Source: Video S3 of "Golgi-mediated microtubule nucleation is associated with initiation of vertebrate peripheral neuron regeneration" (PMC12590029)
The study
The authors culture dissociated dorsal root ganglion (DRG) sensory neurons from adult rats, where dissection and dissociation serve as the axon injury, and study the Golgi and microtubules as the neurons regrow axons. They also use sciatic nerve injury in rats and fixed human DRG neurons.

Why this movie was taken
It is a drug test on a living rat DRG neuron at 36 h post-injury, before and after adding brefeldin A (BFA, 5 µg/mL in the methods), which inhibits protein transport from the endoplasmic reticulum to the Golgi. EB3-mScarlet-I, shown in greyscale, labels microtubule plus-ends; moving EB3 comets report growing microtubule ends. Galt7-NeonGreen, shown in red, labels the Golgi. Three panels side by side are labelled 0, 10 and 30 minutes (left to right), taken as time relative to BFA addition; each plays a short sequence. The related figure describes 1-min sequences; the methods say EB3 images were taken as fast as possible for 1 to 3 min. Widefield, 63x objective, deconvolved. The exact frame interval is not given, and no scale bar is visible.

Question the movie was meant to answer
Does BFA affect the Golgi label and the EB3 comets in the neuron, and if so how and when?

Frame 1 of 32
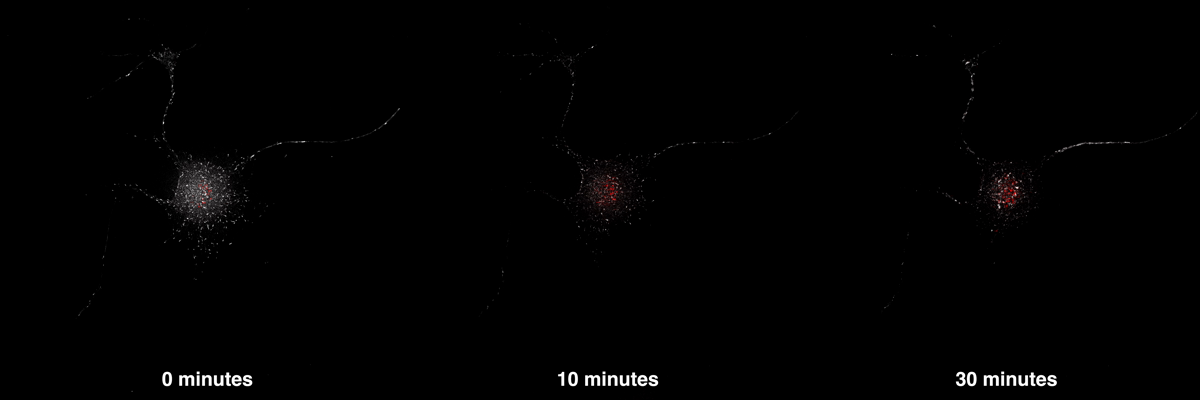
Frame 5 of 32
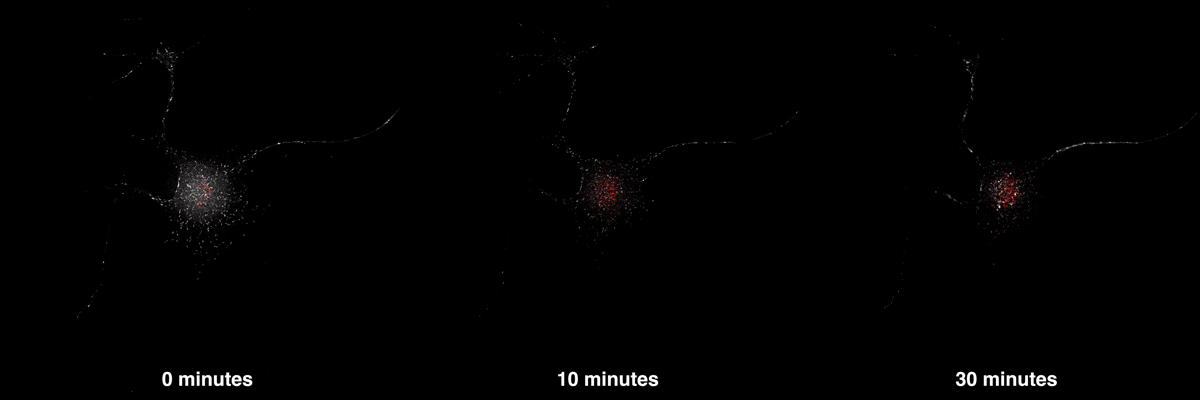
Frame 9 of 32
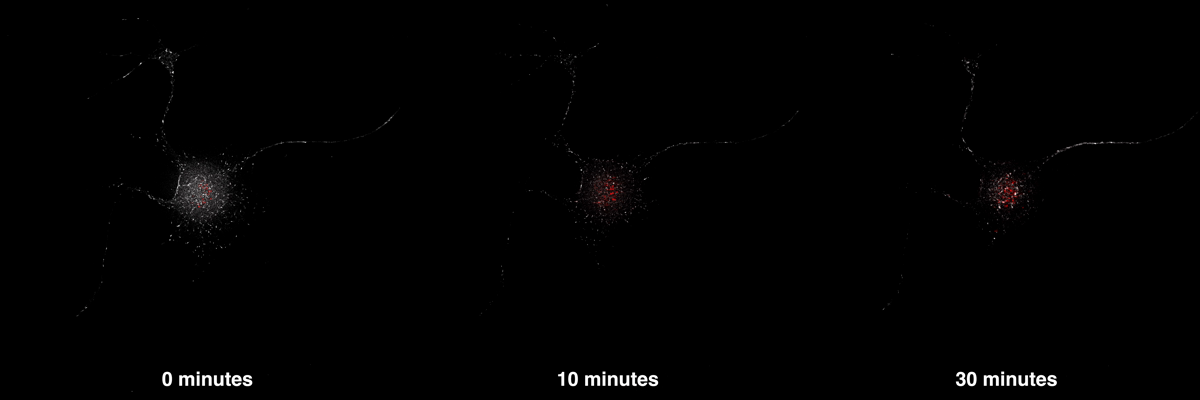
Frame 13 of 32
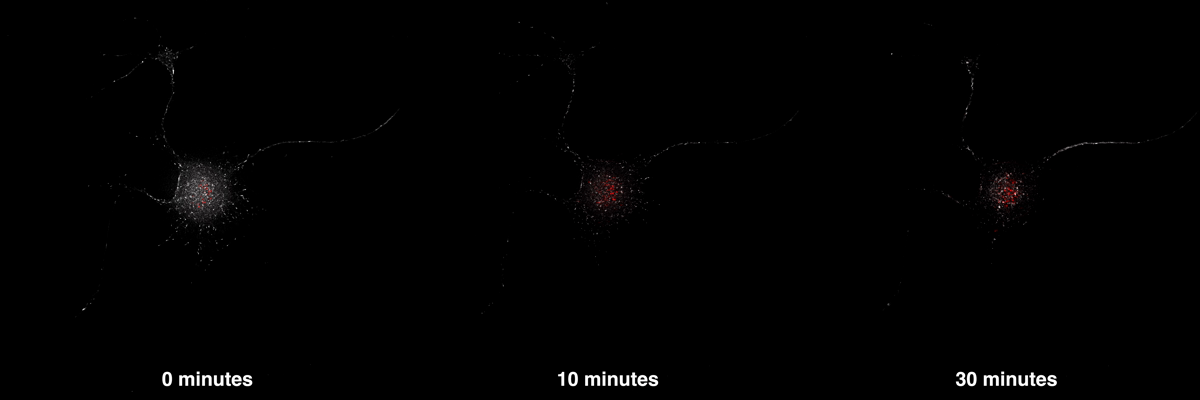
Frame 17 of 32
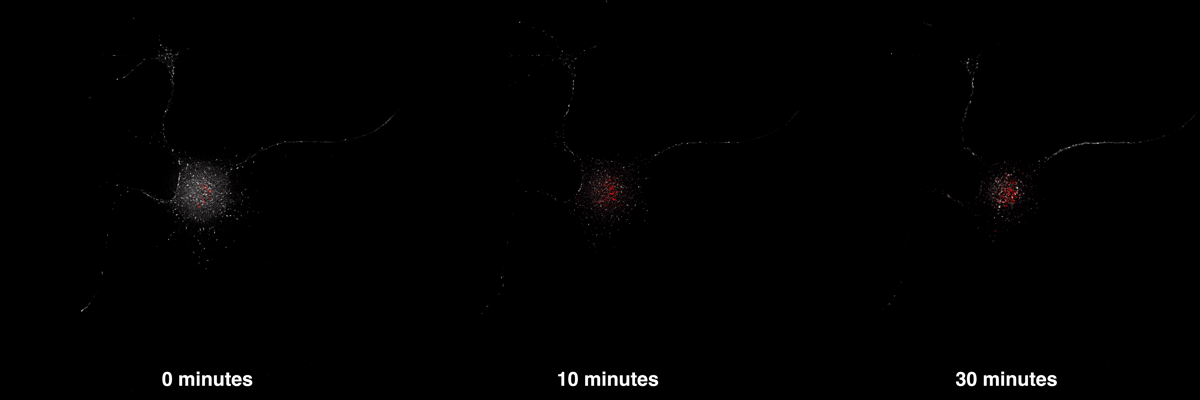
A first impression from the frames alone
Surviving microtubule ends seem to grow more slowly after BFA. Seen: followable EB3 puncta at 10 and 30 min still move mostly outward, but with about half the step per image (few tracks, from the notes). Loss of Golgi-linked nucleation would predict fewer ends; with less competition for tubulin, the remaining ends would be expected to grow at the same speed or faster. Slower growth therefore points to a second effect on elongation, such as stress signalling, altered plus-end regulators, less soluble tubulin, or cooling after the drug was added. The frame interval is not given, so unequal sampling between panels is a serious alternative.

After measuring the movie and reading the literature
Microtubule tips advance half as far after BFA
In the one nerve cell shown, the glowing tips of growing microtubules move about half as far from one image to the next after brefeldin A as before it, but without image times and an untreated control we cannot say that the drug slowed them.

Growing microtubule ends carry EB3 comets, and a comet's step between images gives growth speed only if the interval is known. Two tests that the slower-growth claim needs could not be run: reading the acquisition times, and an EB3 series in vehicle. The cause is therefore untested.

What is seen, in 1 of 1 cell, is a halved step. Each panel holds 16 distinct images, each shown twice, with drift of at most 0.2 px. In the lower somatic margin directed comets advance 1.23 px per image before BFA (122 tracks), 0.67 at 10 min (81) and 0.72 at 30 min (31); the right axon gives 1.32, 0.61 and 0.52, and the other two processes agree. A linking-free displacement analysis agrees, and dimming the first panel does not reduce its step.

Could the later images simply be closer together? The Methods say stacks were taken as fast as possible for 1 to 3 min, and Video S2, another cell, moves only about 0.09 µm per image against about 0.65 here, so intervals probably vary between recordings. The change is also one cell-wide jump while comet loss continues.

Yet the legend describes 1-min sequences and each panel has 16 images. Comets last about as many images before and after (median 5, 5, 4), so they travel a shorter distance. I tested the sampling reading directly. If the interval were halved and nothing else changed, comets at 10 min should persist over two images as well as those at 0 min do over one. They do not: 0.242 against 0.324 for the first step and 0.091 against 0.198 for the second, with non-overlapping intervals. A thinner stack or shorter comet lifetime would still rescue it, and the every-second-image track yield (0.49, 0.35 against 0.51-0.62) is less decisive. Comet length, which I had counted against slowing, failed its positive control and is dropped. Fading is weak evidence.

I put real slowing at about 57%, unequal sampling at 36%. Within real slowing, cooling, handling, vehicle or light takes about 37% and BFA itself 20%.

The paper reports comet loss, not speed; Fig. 4D shows beaded tracks before and smoother ones after, without comment, and Fig. 5D has no BFA. The nearest paper opened, PMC12876149, gives 0.09 µm/s in adult DRG neurites, which at an assumed 4 s interval matches the treated panels, not the untreated one. What remains new is the halved step in one cell.

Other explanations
Unequal frame interval or stack size between panels: about 36%. For: 'as fast as possible for 1 to 3 min' with z-stacks, so the interval is not fixed; Video S2 moves about 0.09 um/image against about 0.65 here at 0 min (figure scale bars), suggesting intervals vary several-fold between recordings, though S2 is another cell; single cell-wide jump. Against: a check persistence, image number, lifetime in images, fading. It survives only if comet lifetime in view also shortened.
Within the 57% for real slowing: cooling, medium change, vehicle or light damage about 37%. For: fast and cell-wide; no vehicle EB3 series found in the paper. Against: heated chamber stated; no clear progression from 10 to 30 min.
Direct BFA or stress effect on elongation: about 20%. For: timing only. Against: no vehicle control, one cell.
Tracking bias from dim or sparse comets: under 5%; dimming raised the measured step slightly rather than halving it.
Focal-plane selection of slower comets: remainder, untested.

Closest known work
Nearest opened: PMC12876149 (passages). Same: EB3 comet speed in regenerating adult DRG neurites, 0.09 +/- 0.03 um/s anterograde. Different: no BFA in the passages read. At an assumed 4 s/image this movie gives about 0.16 um/s before and 0.09 after, so the published speed matches the treated panels; that goes against calling them abnormally slow and does not settle the interval.
PMC12590029 (source, opened): BFA and comet loss in the same cells, no speed.
PMC7394546 (searched inside; only a reference-list passage returned): Golgi-derived microtubules in Drosophila neurons; no BFA speed found.
PMC8606533 (abstract only): EB3 profiles and growth in cultured cells.
Left as new: a halved plus-end step per image after BFA in one neuron. Six searches found no report of growth speed after BFA; absence from full texts is not established.

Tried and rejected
Tracking bias from dimness or threshold: rejected. Duplicate frames: equal in all panels, handled. Drift: at most 0.2 px. Detection counts and drift in a check were centred on the text label and discarded; coordinates corrected in a check. Comet elongation as a clock (0.181, 0.129, 0.211 px^2): failed its positive control, since fast and slow thirds within panel 0 gave 0.188 and 0.187, so I no longer count it against slowing. Fading as a clock: weak. Retrograde kymograph peaks: weak, implausible jumps in panels 1 and 2, not used. Matching Fig. 4D to the movie to count images: resolution and contrast differ too much.

